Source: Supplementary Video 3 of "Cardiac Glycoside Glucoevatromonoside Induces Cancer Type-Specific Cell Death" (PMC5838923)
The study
The authors treat human cancer cell lines with GEV, a plant-derived cardenolide, and examine how it affects their growth, viability and morphology, comparing it with reference drugs and inhibitors.

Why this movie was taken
It is a comparison condition for the GEV movies. A549 human non-small cell lung cancer cells, which grow attached to the dish, are exposed to etoposide (VP16, 50 µM), a chemotherapy drug used as a control. Single panel of label-free brightfield-type images from an IncuCyte system in an incubator (37°C, 5% CO2); no fluorescent marker, so grey levels show only cell outline and texture. One image every 3 h, in a 72 h experiment; the printed clock runs from day 0, 15:00 to day 3, 0:00 in the usable frames. Printed scale bar 400 µm. The treatment is inferred from file number and supplement list; no label in the frames confirms it.

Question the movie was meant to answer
How do the number, shape and attachment of A549 cells behave over three days in this drug, and how does this compare with other treatments?

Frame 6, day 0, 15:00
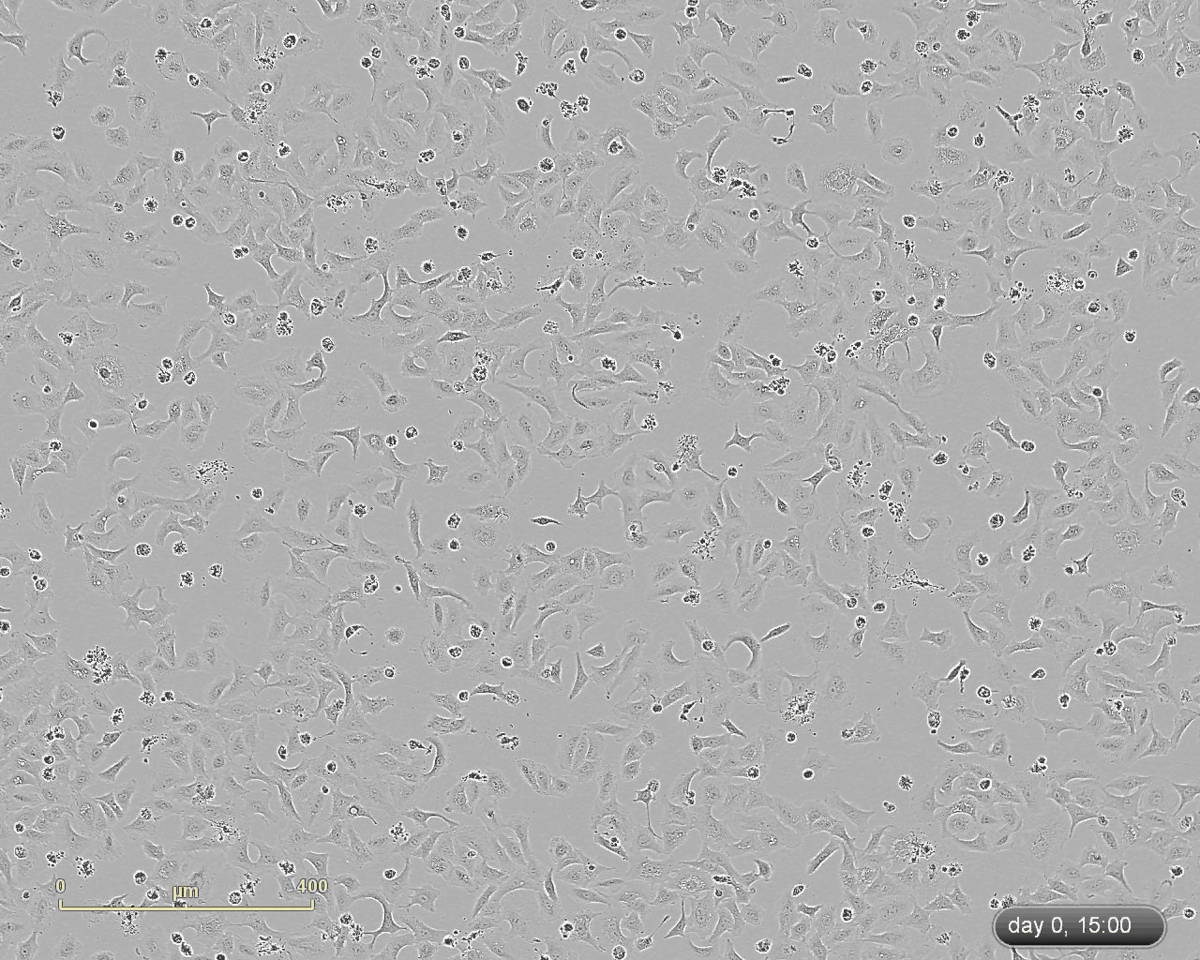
A549 cells are lung carcinoma epithelial cells that grip the dish through integrin adhesions, spread on actin-rich edges, crawl and, in healthy culture, divide about once a day until they fill the gaps. Each rounds up briefly for mitosis and then flattens again. Etoposide, the drug listed for this movie, traps topoisomerase II on cut DNA, so double-strand breaks accumulate, especially in replicating cells. A549 cells carry wild-type p53, and 50 µM etoposide is known to cleave caspase-3 in them within 16 h (PMC2099441), so damage can either arrest them, often as enlarged, flat cells, or kill them. The movie tests which outcome dominates, and whether the cells stay attached.

By now the population is mixed. Most cells remain attached and well spread, as polygons, spindles or crescents with visible nuclei, forming a subconfluent layer with open substrate between them. Scattered among them are many compact, refractile round cells. Smooth ones could be in mitosis, but many are knobbly or broken into beaded clusters, which fits apoptotic blebbing and fragmentation, and a few cells have shrunk onto thin, beaded processes. The wave is recent: this field held about 50 compact bodies at 6:00, about 90 at 9:00 and about 230 now, while the paper's untreated A549 field stayed near 75 to 105. Death well above the untreated level is therefore under way, as expected for this drug, though brightfield cannot show the cause of any single death.

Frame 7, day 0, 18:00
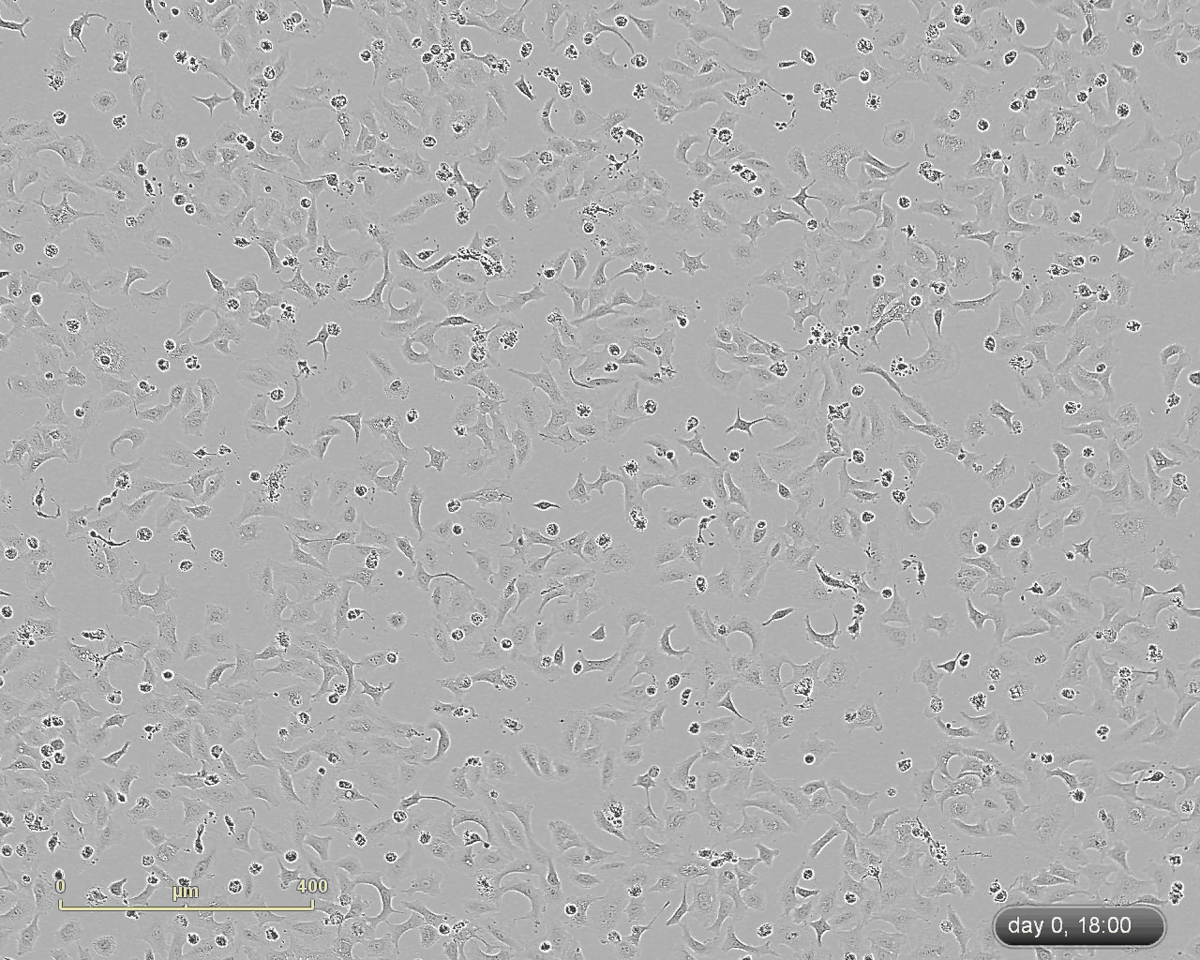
Individual A549 cells are dying one after another while most of their neighbours hold on. Over these 3 h, at least one spread cell in the central group collapses into a dark, beaded body on thin retraction fibres, and similar shrunken, beaded figures appear at scattered sites elsewhere. This supports the earlier reading of ongoing death and fits apoptosis: known caspase activity dismantles adhesions and drives actomyosin blebbing. Contact loss, condensation and fragmentation can therefore all fall within one sampling interval.

Several fragment clusters have disappeared or changed position, probably because dead remnants detach and drift, so counting round bodies would misjudge cumulative death. The survivors mostly keep their places and shapes, including spindle-shaped, star-shaped and large flat granular cells, and the gaps do not visibly fill. The asynchrony would suit damage whose consequences depend on cell-cycle stage and p53 response, though that is a guess. Smooth round cells could still be mitotic; I cannot identify a completed division at this spacing.

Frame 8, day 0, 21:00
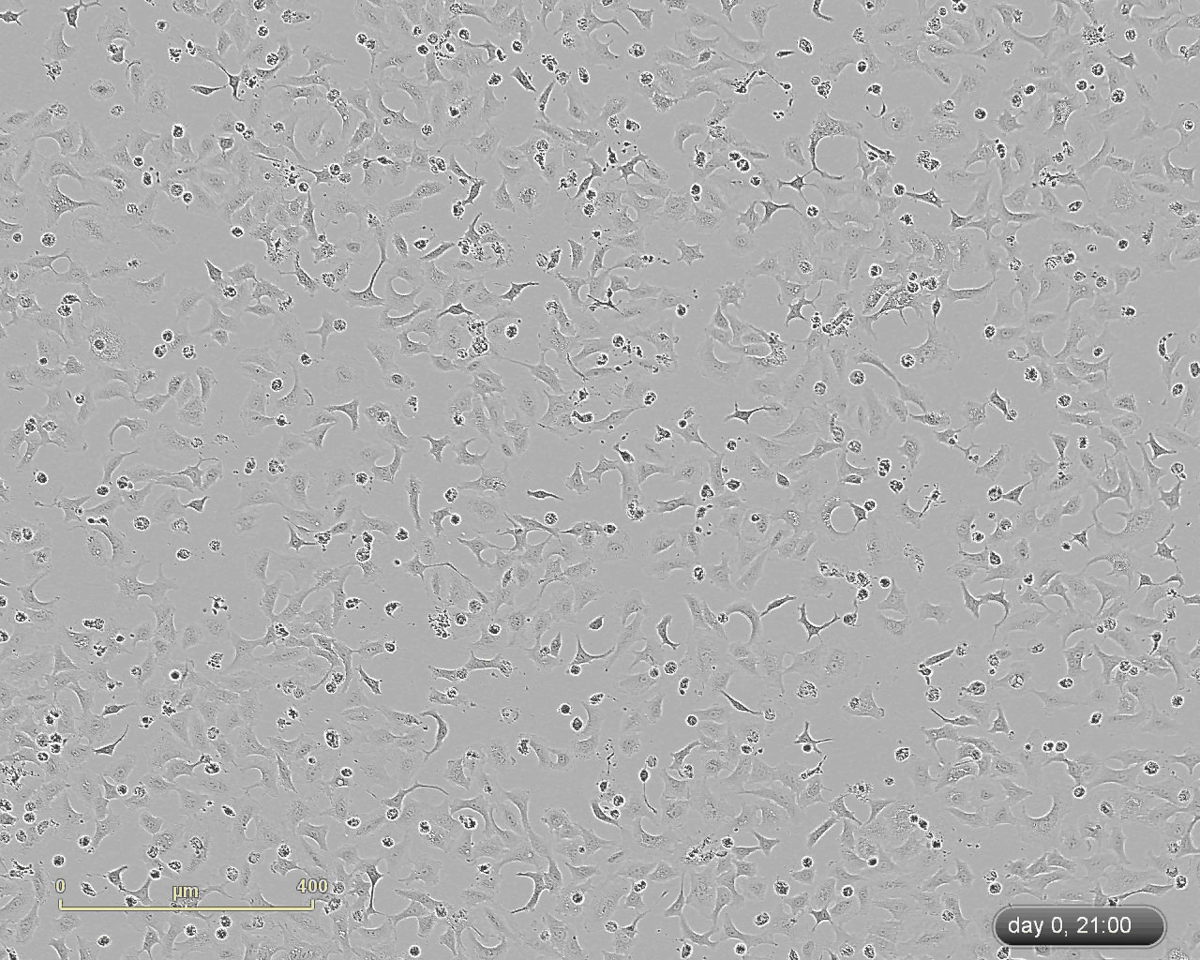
Attached A549 cells keep dying one at a time, and this interval shows part of the sequence. In the central group, a dark, elongated cell that had already contracted at 18:00 is now a beaded cluster, so shrinkage can precede fragmentation. Nearby, other spread cells darken and narrow onto pointed processes, suggesting weakened adhesion while actomyosin still pulls, possibly an early step toward death. However, an established star-shaped cell and a small dark spindle survive almost unchanged, so a contracted shape does not guarantee imminent collapse.

Large, flat granular cells are also vulnerable or at least unstable: one pulls into a narrow, granular arc around cleared substrate. The granules could be vacuoles or engulfed debris; brightfield cannot separate these.

Most other neighbours stay spread, and the gaps do not visibly fill. Any division is therefore not producing obvious net growth, consistent with damage-induced arrest plus asynchronous apoptosis, though arrest itself is not demonstrated.

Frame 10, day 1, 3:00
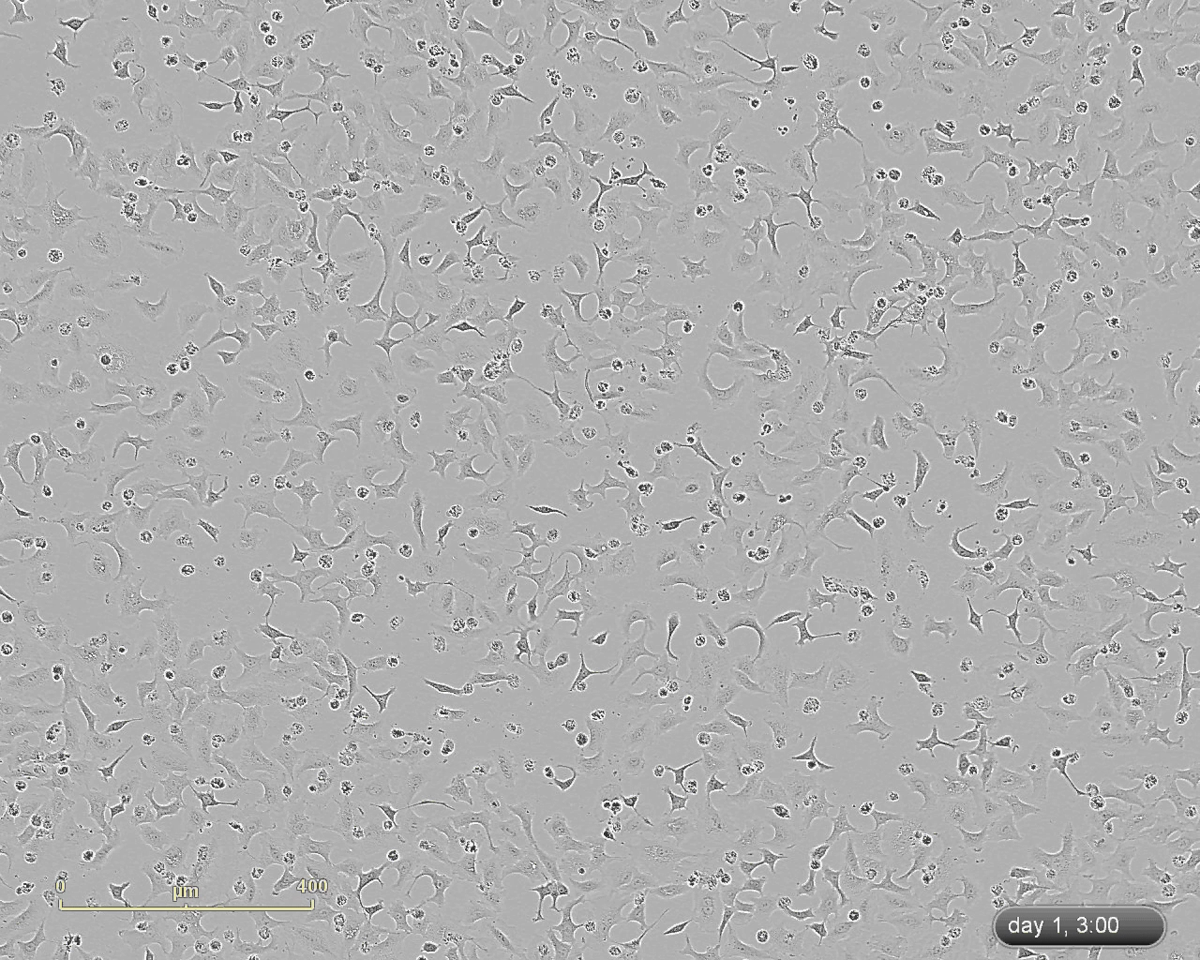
The A549 cells are splitting further into those completing death and those that only pull in their edges. In the central group, a dark, contracted star-shaped cell still intact at 21:00 breaks into a beaded cluster by 0:00 and leaves only a small remnant by 3:00. That cell had already stood contracted since at least day 0, 15:00, so its adhesions held under tension for 6 h or more before fragmentation and loss of most of the body, which together took 6 h or less. Slow contraction followed by abrupt execution is what apoptosis would predict if caspases fire late.

Other cells retract without dying. A flat neighbour becomes a crescent around bare substrate by 0:00 and holds that shape. The granular arc-shaped cell from the last note reshapes into an attached cell with long processes, so its retraction was not a death sentence.

Concave, pointed outlines now look more common, probably because actomyosin tension outweighs protrusion between the remaining adhesions; damage signalling or lost neighbours could contribute. The small dark spindle and pale star persist. Open substrate still does not fill, so survival without obvious net growth continues.

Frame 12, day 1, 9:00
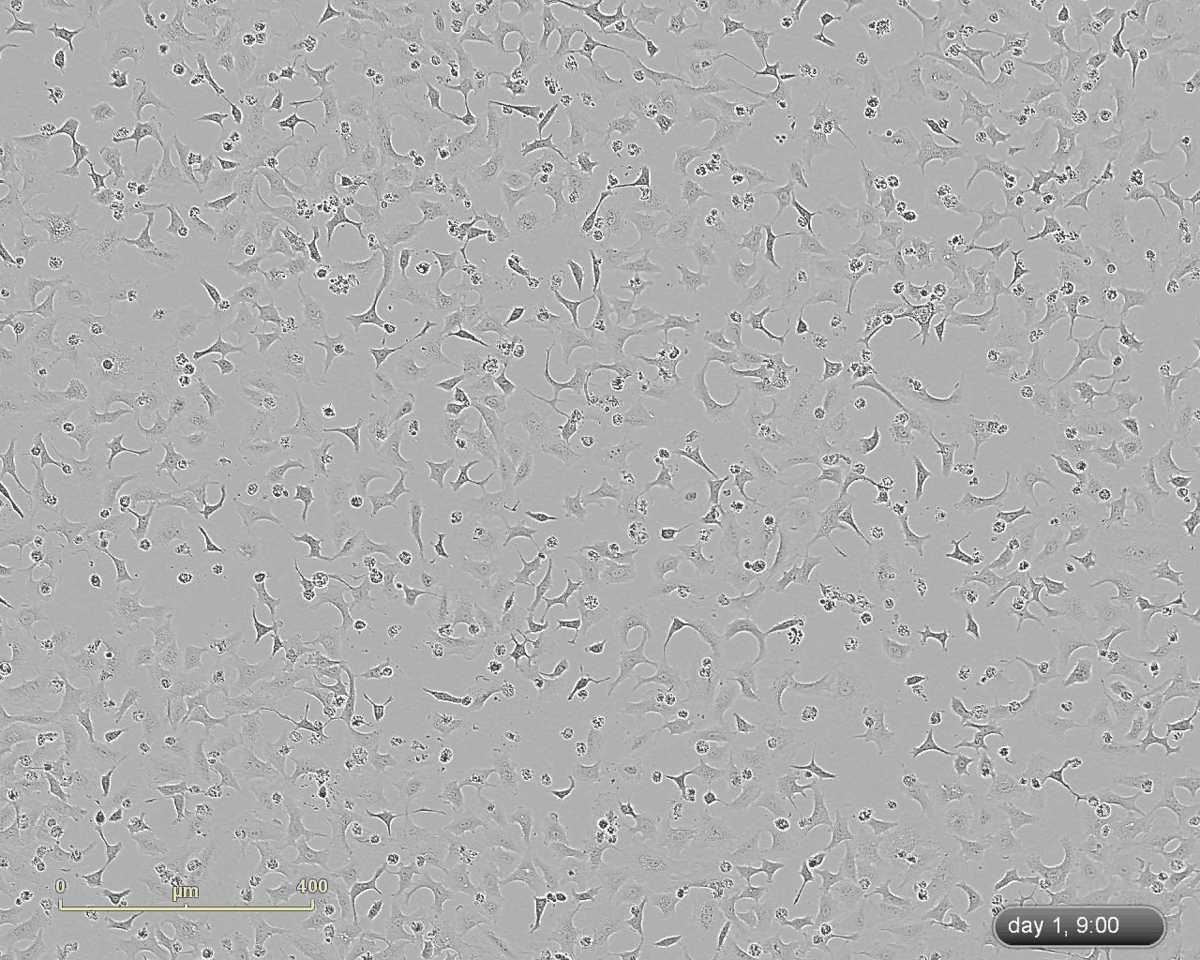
The culture keeps losing A549 cells singly, and this interval shows that a flat cell can die without a long contracted stage. In the central group, a small, thin, spread cell lying at the end of a curved process gives way to a cluster of beads by 6:00, and the beads are still there at 9:00. That fits apoptosis, in which caspases release adhesions while actomyosin contracts. Flattening therefore does not by itself mark a stably arrested survivor.

Contraction still does not predict death. Another spread cell, littered with beads, pulls up onto two branching processes by 6:00 and is a small, knobbly body by 9:00, but it stays in one piece, so death is possible and not shown. A cell on long, thin processes with a knobbly body against it narrows further and keeps its grip. A dark, branched cell nearby, with dead-looking beads against it, stretches into a long bridge and stays attached, and both the small dark spindle and the large crescent persist. Another attached cell deepens its hooked outline, while an arched pair loses its bridge, consistent with survivors holding onto fewer contacts under tension. No division is identifiable and gaps stay open, so gradual loss without visible replacement continues.

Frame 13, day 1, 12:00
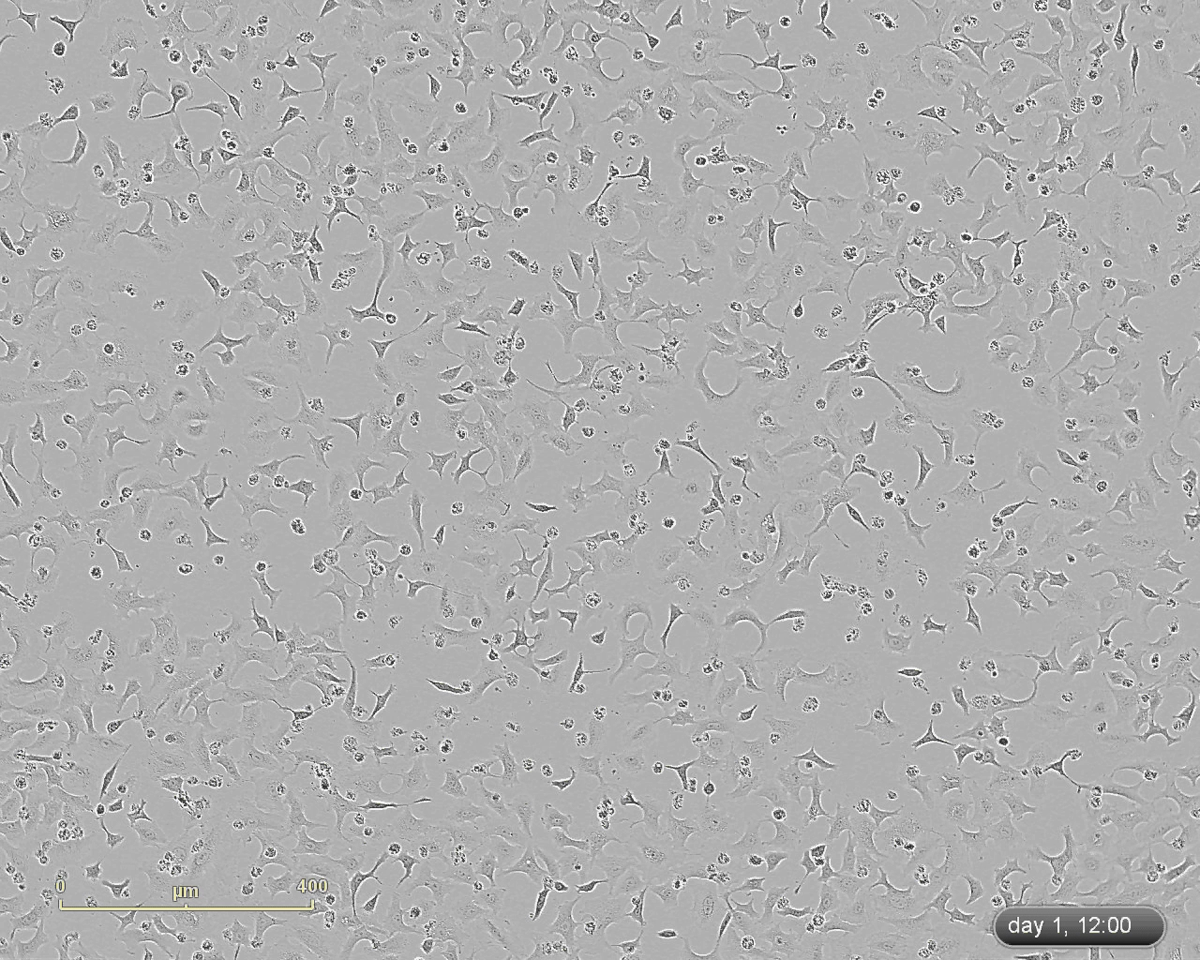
The attached A549 cells are still remodelling their contacts, and in both directions. One dark, branched cell beside the small crescent respreads into a paler polygon, and a compact cell stretches into a spindle against neighbouring beads, so adhesion and cytoskeletal renewal persist a day into the movie. Meanwhile, a flat polygon becomes a dark, spiky star, and another narrows onto processes, probably because actomyosin tension exceeds the grip of its remaining adhesions. A smoothly curved cell pulls into a branched, three-pointed outline, while both established crescents barely change.

Death continues beside this: a knobbly, dark branched cell gives way to a tight beaded cluster, consistent with apoptotic fragmentation within one interval. The long bridge in the bead-laden group shortens towards a compact, granular star, which could be retraction or early death. No division is identifiable, and gaps stay open. That fits a damaged, largely non-expanding population, but slow cycling balanced by death is not excluded.

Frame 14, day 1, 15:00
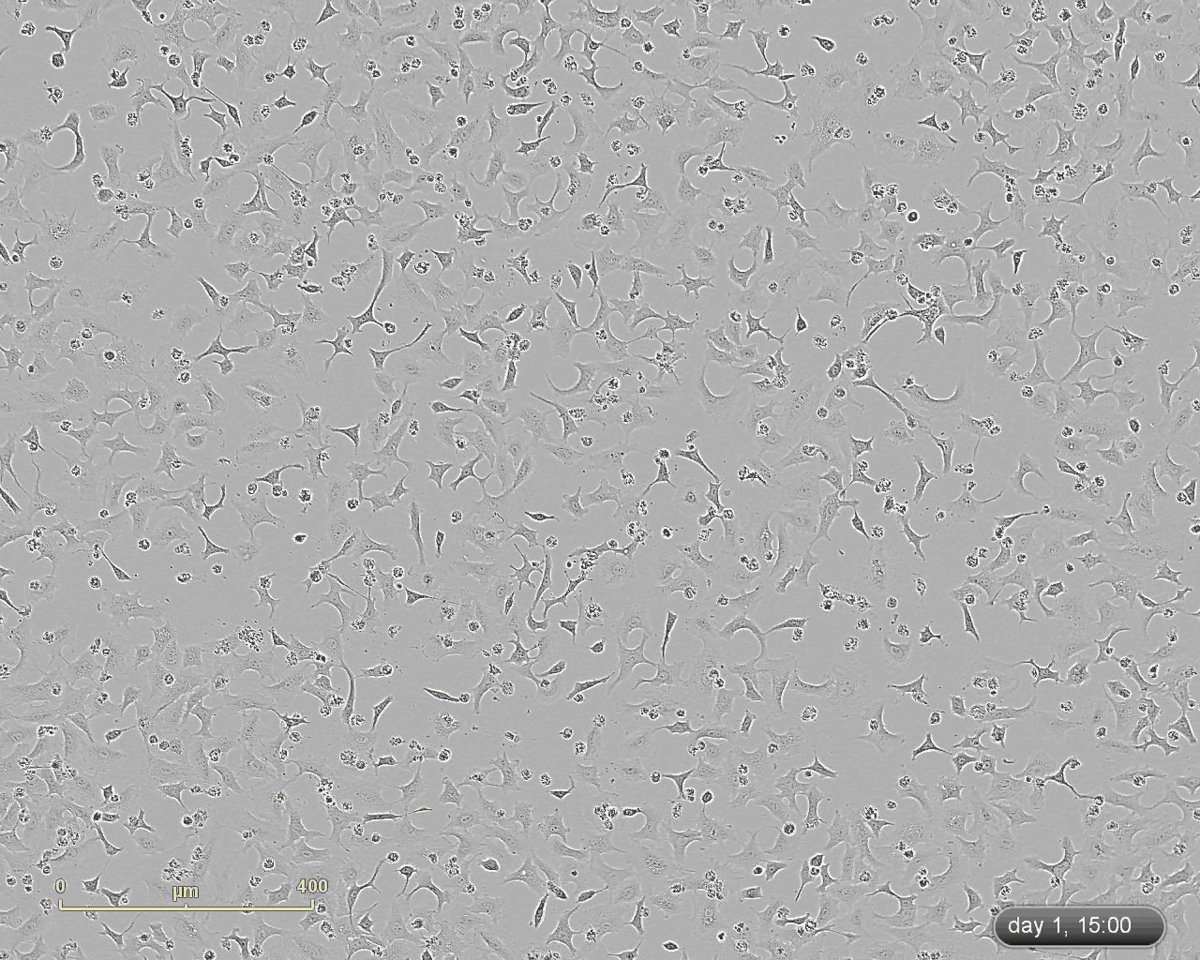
The A549 cells are still dying singly, while neighbours that stay attached pull in to fewer points of grip. Toward the lower edge of the central group, a flat, pale cell gives way to a chain of beads, while the dark, stretched cells around it hold on. Elsewhere in the group, a knobbly, elongated body breaks into looser fragments, and one arm of a long bridge rounds into a compact, granular body. These fit apoptosis, with blebbing followed by separation of the pieces. The opposite also happens: a knobbly, compact body left over from the morning puts branched processes back out, so blebs alone do not prove death.

Two flat cells with a round remnant lying on or against them retract, one into a dark star and the other into a three-armed shape. The remnants may be partly engulfed or merely stuck, and nothing shows that they cause the retraction. A branched cell smooths into a long-tailed hook, and another draws out a longer process. Tension probably collapses the edge between surviving adhesions.

Retraction remains non-lethal for some: a small, pointed cell beside beads elongates into a spindle, and the established crescents persist. Gaps stay open and no division is identifiable, so survival still brings no visible expansion.

